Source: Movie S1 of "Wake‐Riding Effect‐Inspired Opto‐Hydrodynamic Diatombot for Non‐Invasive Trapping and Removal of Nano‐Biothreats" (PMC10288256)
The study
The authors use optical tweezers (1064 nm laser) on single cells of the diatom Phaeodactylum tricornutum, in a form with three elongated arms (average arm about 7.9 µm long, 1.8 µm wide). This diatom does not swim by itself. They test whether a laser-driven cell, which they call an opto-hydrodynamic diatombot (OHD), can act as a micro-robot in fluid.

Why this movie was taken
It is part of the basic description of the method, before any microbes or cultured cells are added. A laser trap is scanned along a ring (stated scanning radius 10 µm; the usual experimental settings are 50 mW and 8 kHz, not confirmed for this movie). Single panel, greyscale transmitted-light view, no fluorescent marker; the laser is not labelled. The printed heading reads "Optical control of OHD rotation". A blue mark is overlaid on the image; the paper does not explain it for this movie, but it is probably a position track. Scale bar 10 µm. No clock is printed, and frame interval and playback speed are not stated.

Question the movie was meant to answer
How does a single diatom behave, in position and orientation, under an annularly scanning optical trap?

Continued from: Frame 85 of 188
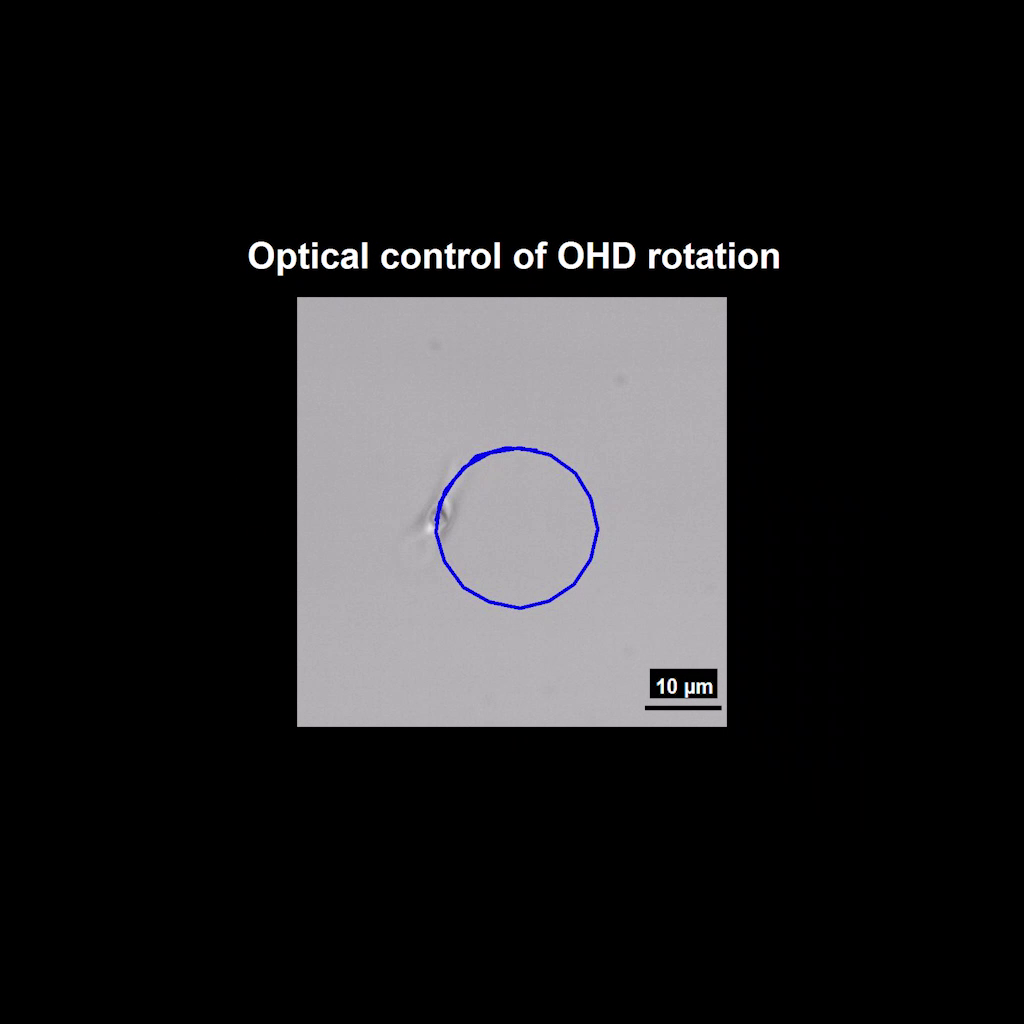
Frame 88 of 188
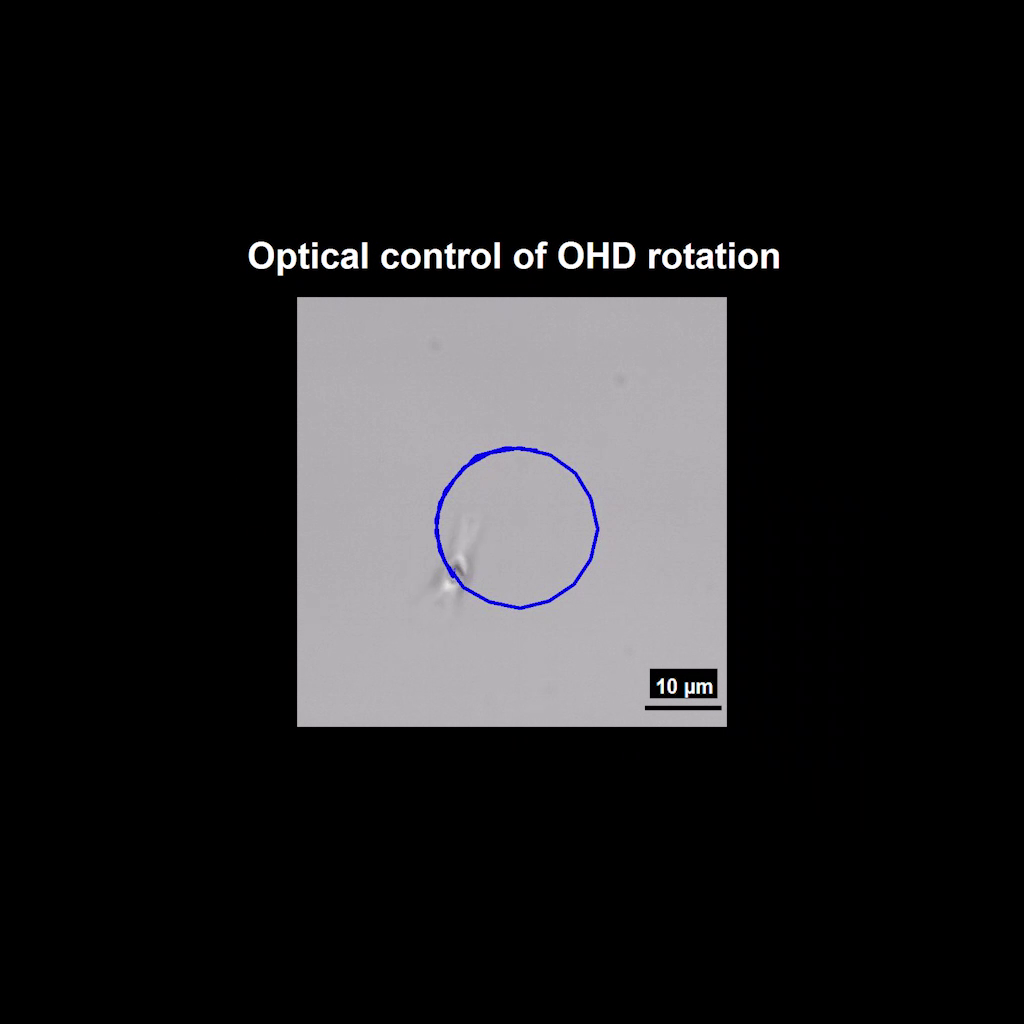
The ring trap carries the diatom another 45° or so around its second lap. The cell makes two steps of about 4 µm, after one interval with no movement that is a repeated image. Its body stays within about a micrometre of the first-lap path, so guidance is unchanged at this point on the ring.

The cell mostly translates, not spins: its heading swings by about 45° while the long arm turns only about 5°, with the orbit. The arm therefore no longer lies along the path and now trails inside the ring, so net torque in the plane is evidently weak here.

The long arm is clear again at roughly 7 µm, so its apparent shortening before was mostly masking by the overlaid track. The opposite arms also show more distinctly as a splayed pair because the track has moved off them, which gives no evidence of a roll.

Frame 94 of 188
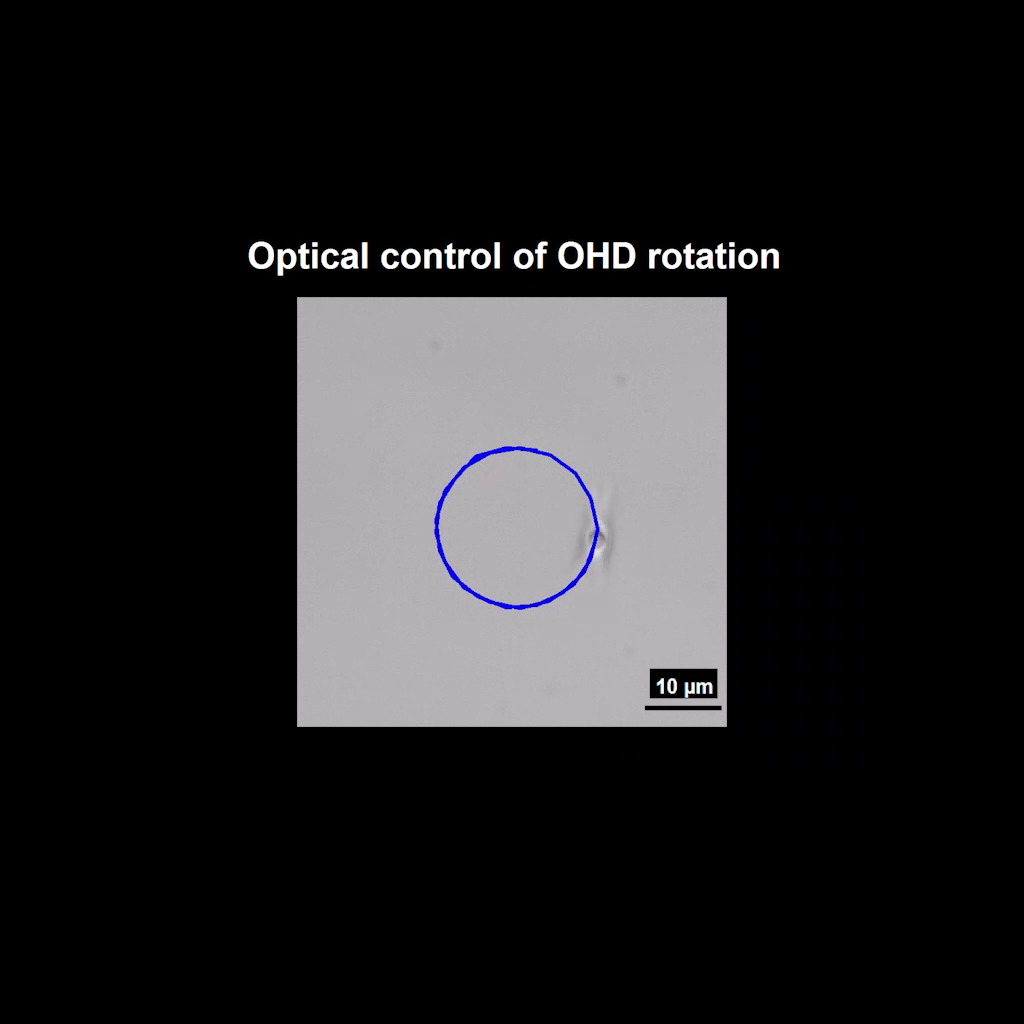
The ring trap carries the diatom another 130° or so, bringing its second lap to roughly three-quarters complete. The cell makes six even steps of about 4 µm, with no pause, and stays close to its first-lap path.

The cell still mostly translates, but its long arm swings roughly 10–15° in the same sense as the orbit. The first lap showed a similar swing over this part of the ring, which supports repeated rocking. The arm turns mainly while the body moves across its axis and changes little once it lies nearly along the path. That timing fits drag torque, although uneven light around the ring could also repeat each lap.

The opposite arms now point more symmetrically about the direction the long arm has reached, but they keep their splay of roughly 70° and turn with it. The three arms therefore rotate as one stiff body in the image plane, and no roll is needed to explain the change.

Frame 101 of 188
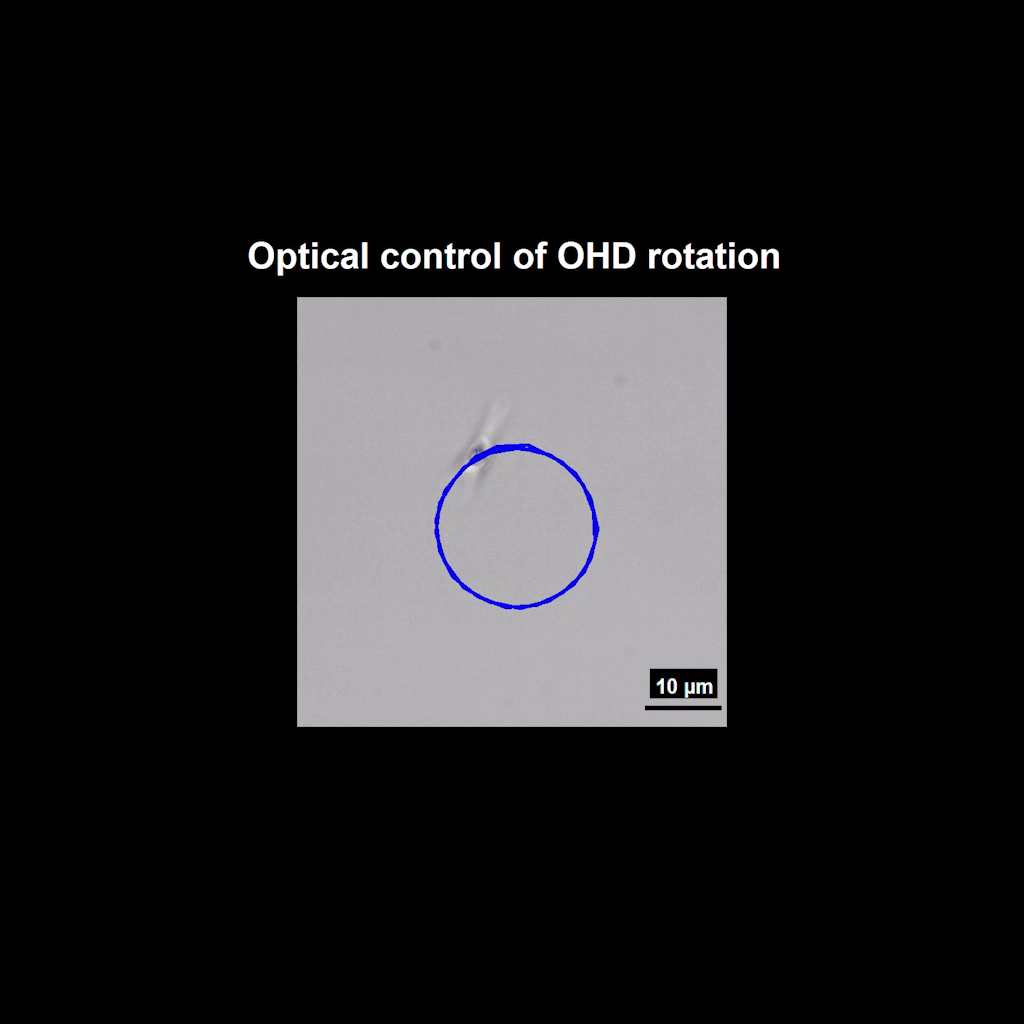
The ring trap has carried the diatom through another roughly 135°, completing its second orbit and beginning a third. The cell takes six steps of about 4 µm, with one skipped interval that is a repeated image, and its track overlaps the earlier laps to within about a micrometre. Two closed orbits at the same radius and step size show that the drive is closely repeatable.

The cell swings its long arm back by about 20° against the sense of the orbit, as it did when the first lap closed, so the rocking recurs with little net spin. The arm barely turns while it lies along the path, then swings as the body moves across its axis and its outer end trails. That timing again favours drag torque from a light grip slightly ahead of the centre of drag. Because both swings recur at the same places on the ring, uneven light there remains an alternative.

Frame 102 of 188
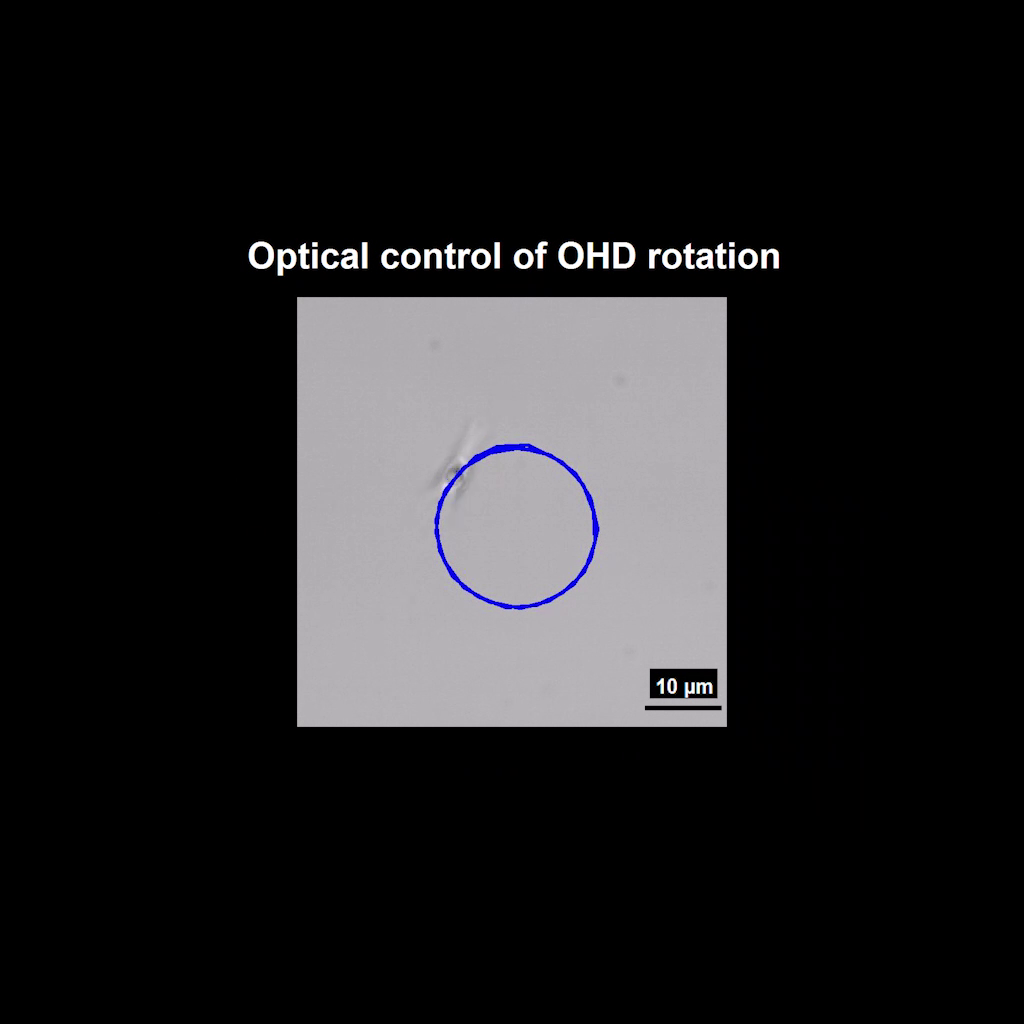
The ring trap carries the diatom one more step into its third lap. The cell advances about 4 µm, roughly 22° of arc, and its body stays on the earlier track to within about a micrometre. Optical push and viscous drag therefore still balance at this point as they did on the first two laps.

The cell translates almost without turning. Its long arm holds its direction to within a few degrees, so it now trails only about 20° off the line of travel. The backward swing seen as the second lap closed has thus all but stopped, as it did here on the second lap. Drag torque should weaken as the trailing arm nears the path, which fits, but uneven light around the ring predicts the same pause.

The long arm is fainter, though nearly as long, so a slight tilt or focus change is possible; one step cannot separate them.

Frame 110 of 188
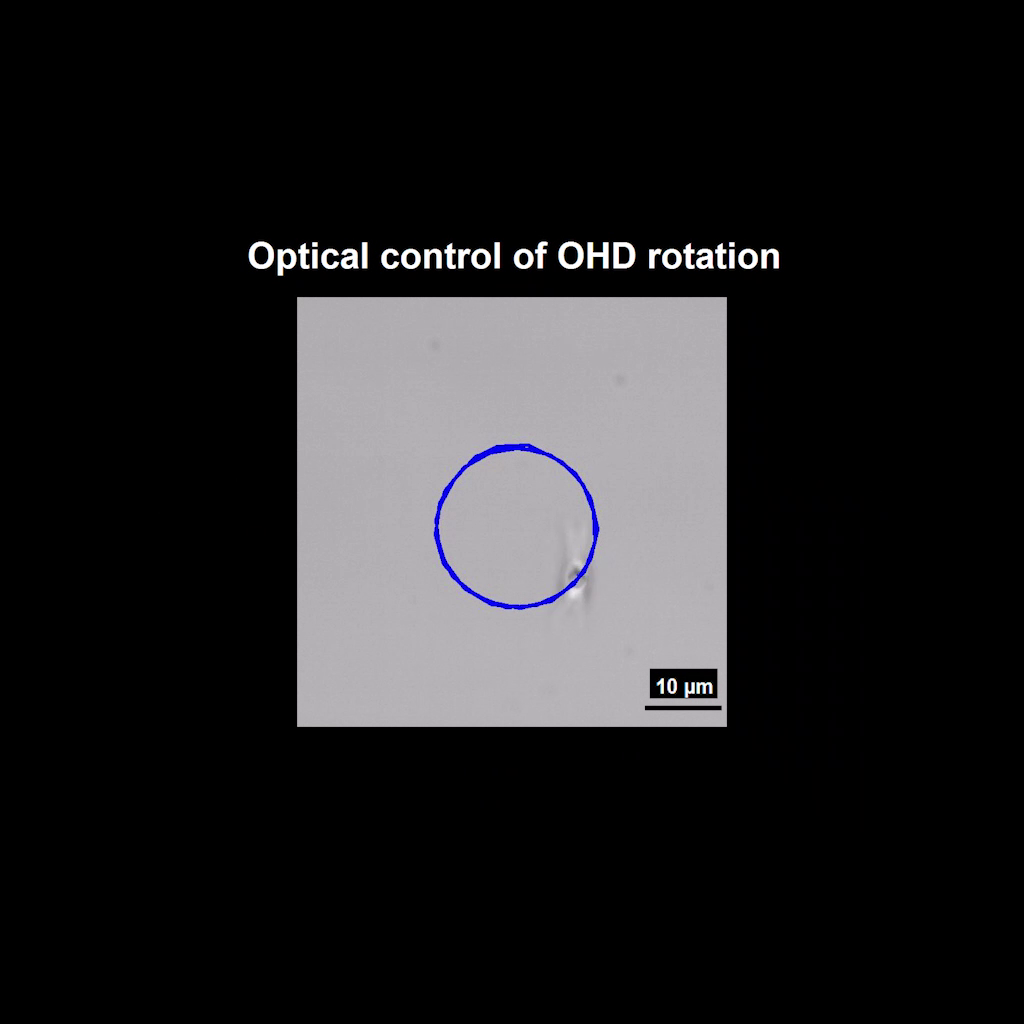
The ring trap carries the diatom nearly half a lap further, to about two-thirds of the way round its third orbit. The cell averages about 4 µm per frame with no pause, and its body stays within about a micrometre of the earlier track.

The cell swings its long arm about 20–30° in the sense of the orbit, while its heading turns by about 175°. Most of this swing comes as the body moves across the arm's axis with the arm's outer end lagging. This third repeat strengthens the rocking picture. It fits drag torque on a cell gripped ahead of its centre of drag, though fixed unevenness in the light remains possible. With so little spin, the cell now travels with its long arm toward the front, within about 45° of its heading, having started this stretch with the paired arms in front.

The opposite arms again look nearly symmetrical, as on lap two, but they keep the same splay and have simply turned with the long arm, as a stiff cell rotating in the plane would.

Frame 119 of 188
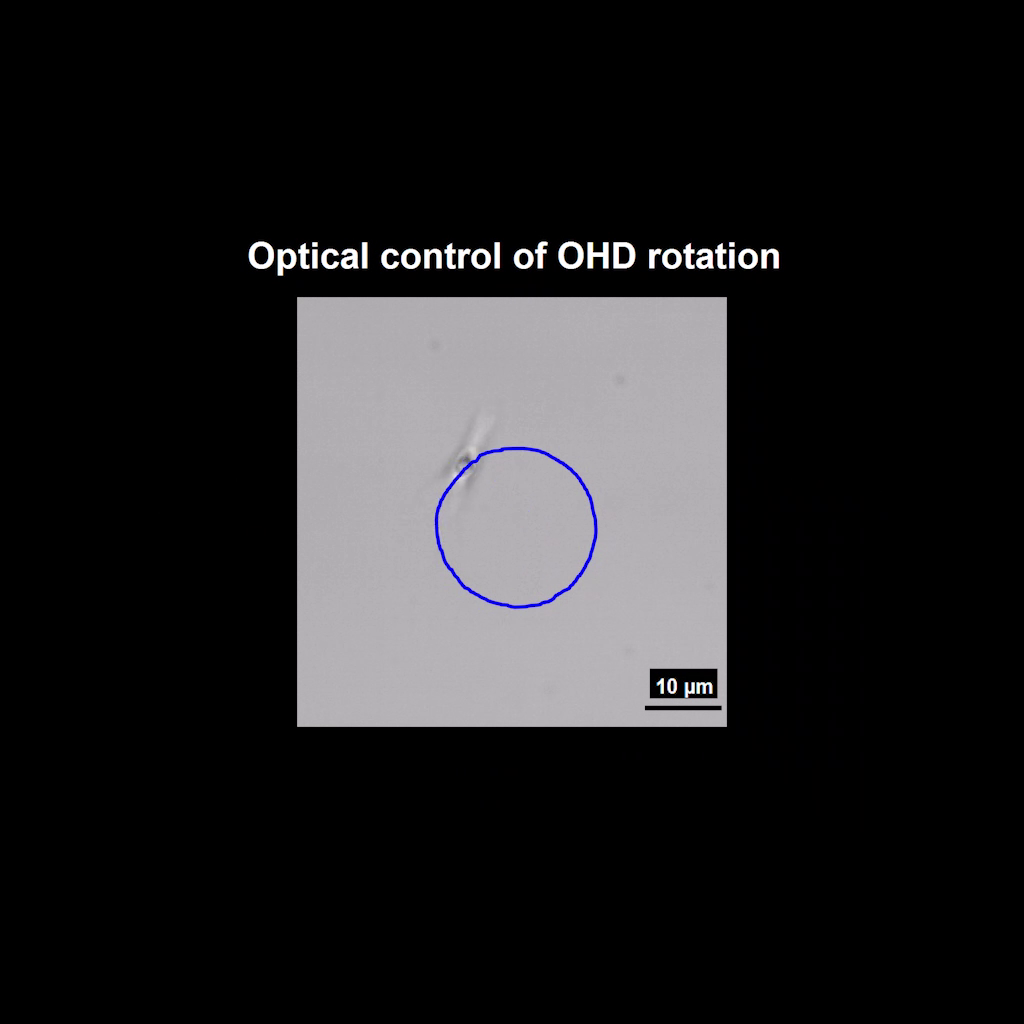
The ring trap carries the diatom through the end of its third orbit, which closes near frame 117, and nearly 60° into a fourth; the rocking repeats. The cell takes about 4 µm per frame, apart from one repeated image, and its body stays within about a micrometre of its earlier path.

The cell barely turns while its long arm lies along the path and leads. As the body then crosses the arm's axis with the outer end lagging, the arm swings about 20–30° against the orbit. This is the same timing as at the close of laps one and two, which fits drag torque, though fixed unevenness in the light remains possible.

By the last frame the arm trails behind the body, within about 20° of the line of travel. The track is redrawn there as one thinner, more finely stepped loop, yet the cell makes its usual 4 µm step across that change with no jump in position or orientation. The same cell is therefore still on the same orbit at the same pace, and only the overlay has changed.

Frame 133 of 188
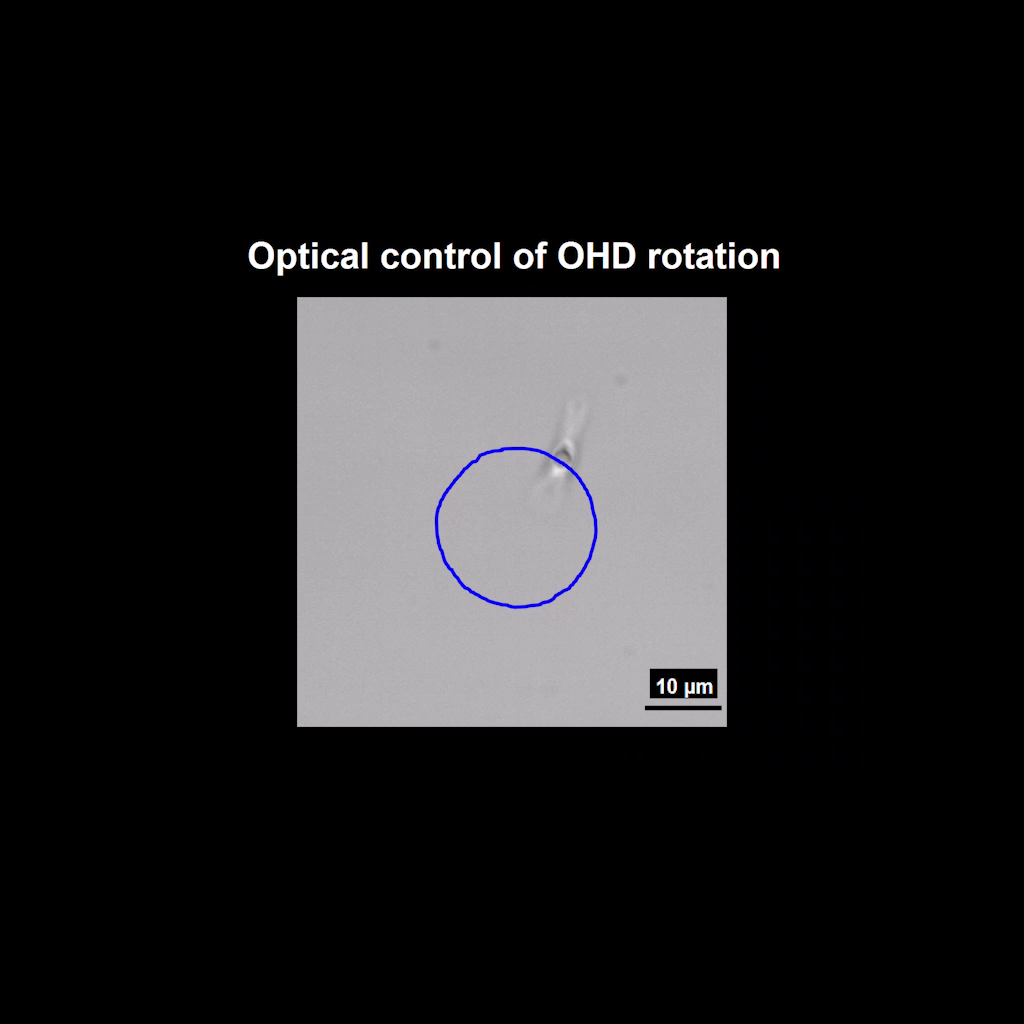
The ring trap now carries the diatom about 285° further, through most of another circuit. The cell still averages close to 4 µm per frame, with one repeated image, and its body stays within about a micrometre of the drawn loop. The finer steps in the redrawn track therefore reflect denser sampling or smoothing, not a slower orbit. That loop no longer grows, so the cell's own position is the evidence for its motion.

The cell rocks again. Its long arm swings about 20–30° with the orbit, largely as the body crosses the arm's axis with the outer end lagging inside the ring. It then turns little while the arm leads along the path, and swings back about 10–15° once the outer end lags outside. Both reversals match earlier laps, favouring drag torque on a body-gripped cell, but fixed unevenness in the light could repeat in the same places.

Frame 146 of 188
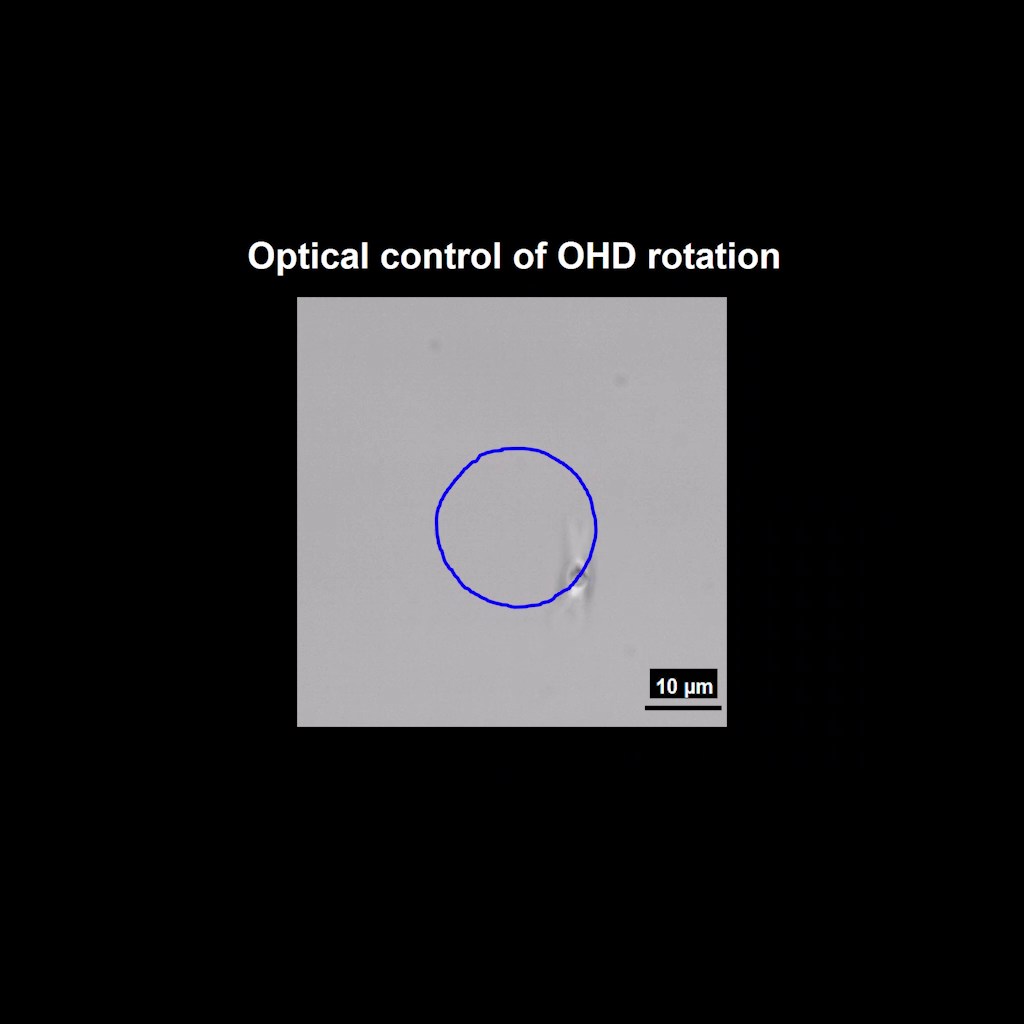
The ring trap carries the diatom through roughly another 260°, finishing the circuit it was on and taking it well into the next. The cell still moves about 4 µm per frame, apart from one early interval that is a repeated image. Its body stays within about a micrometre of the drawn loop.

The cell's long arm first swings about 15° against the orbit, with its outer end lagging outside the ring. It turns little while trailing along the path, then swings back about 25–30° with the orbit as the body crosses the arm's axis and the outer end lags inside. Spread over most of a lap, this leaves the cell's orientation only modestly changed, so it rocks while orbiting without spinning in step. The timing again suits drag torque on a cell gripped ahead of its drag centre, though fixed unevenness in the light remains possible.

The opposite arms turn with the long arm and keep their splay, so the change from one-sided to nearly symmetrical is the same in-plane rocking of a stiff cell and not a separate roll.

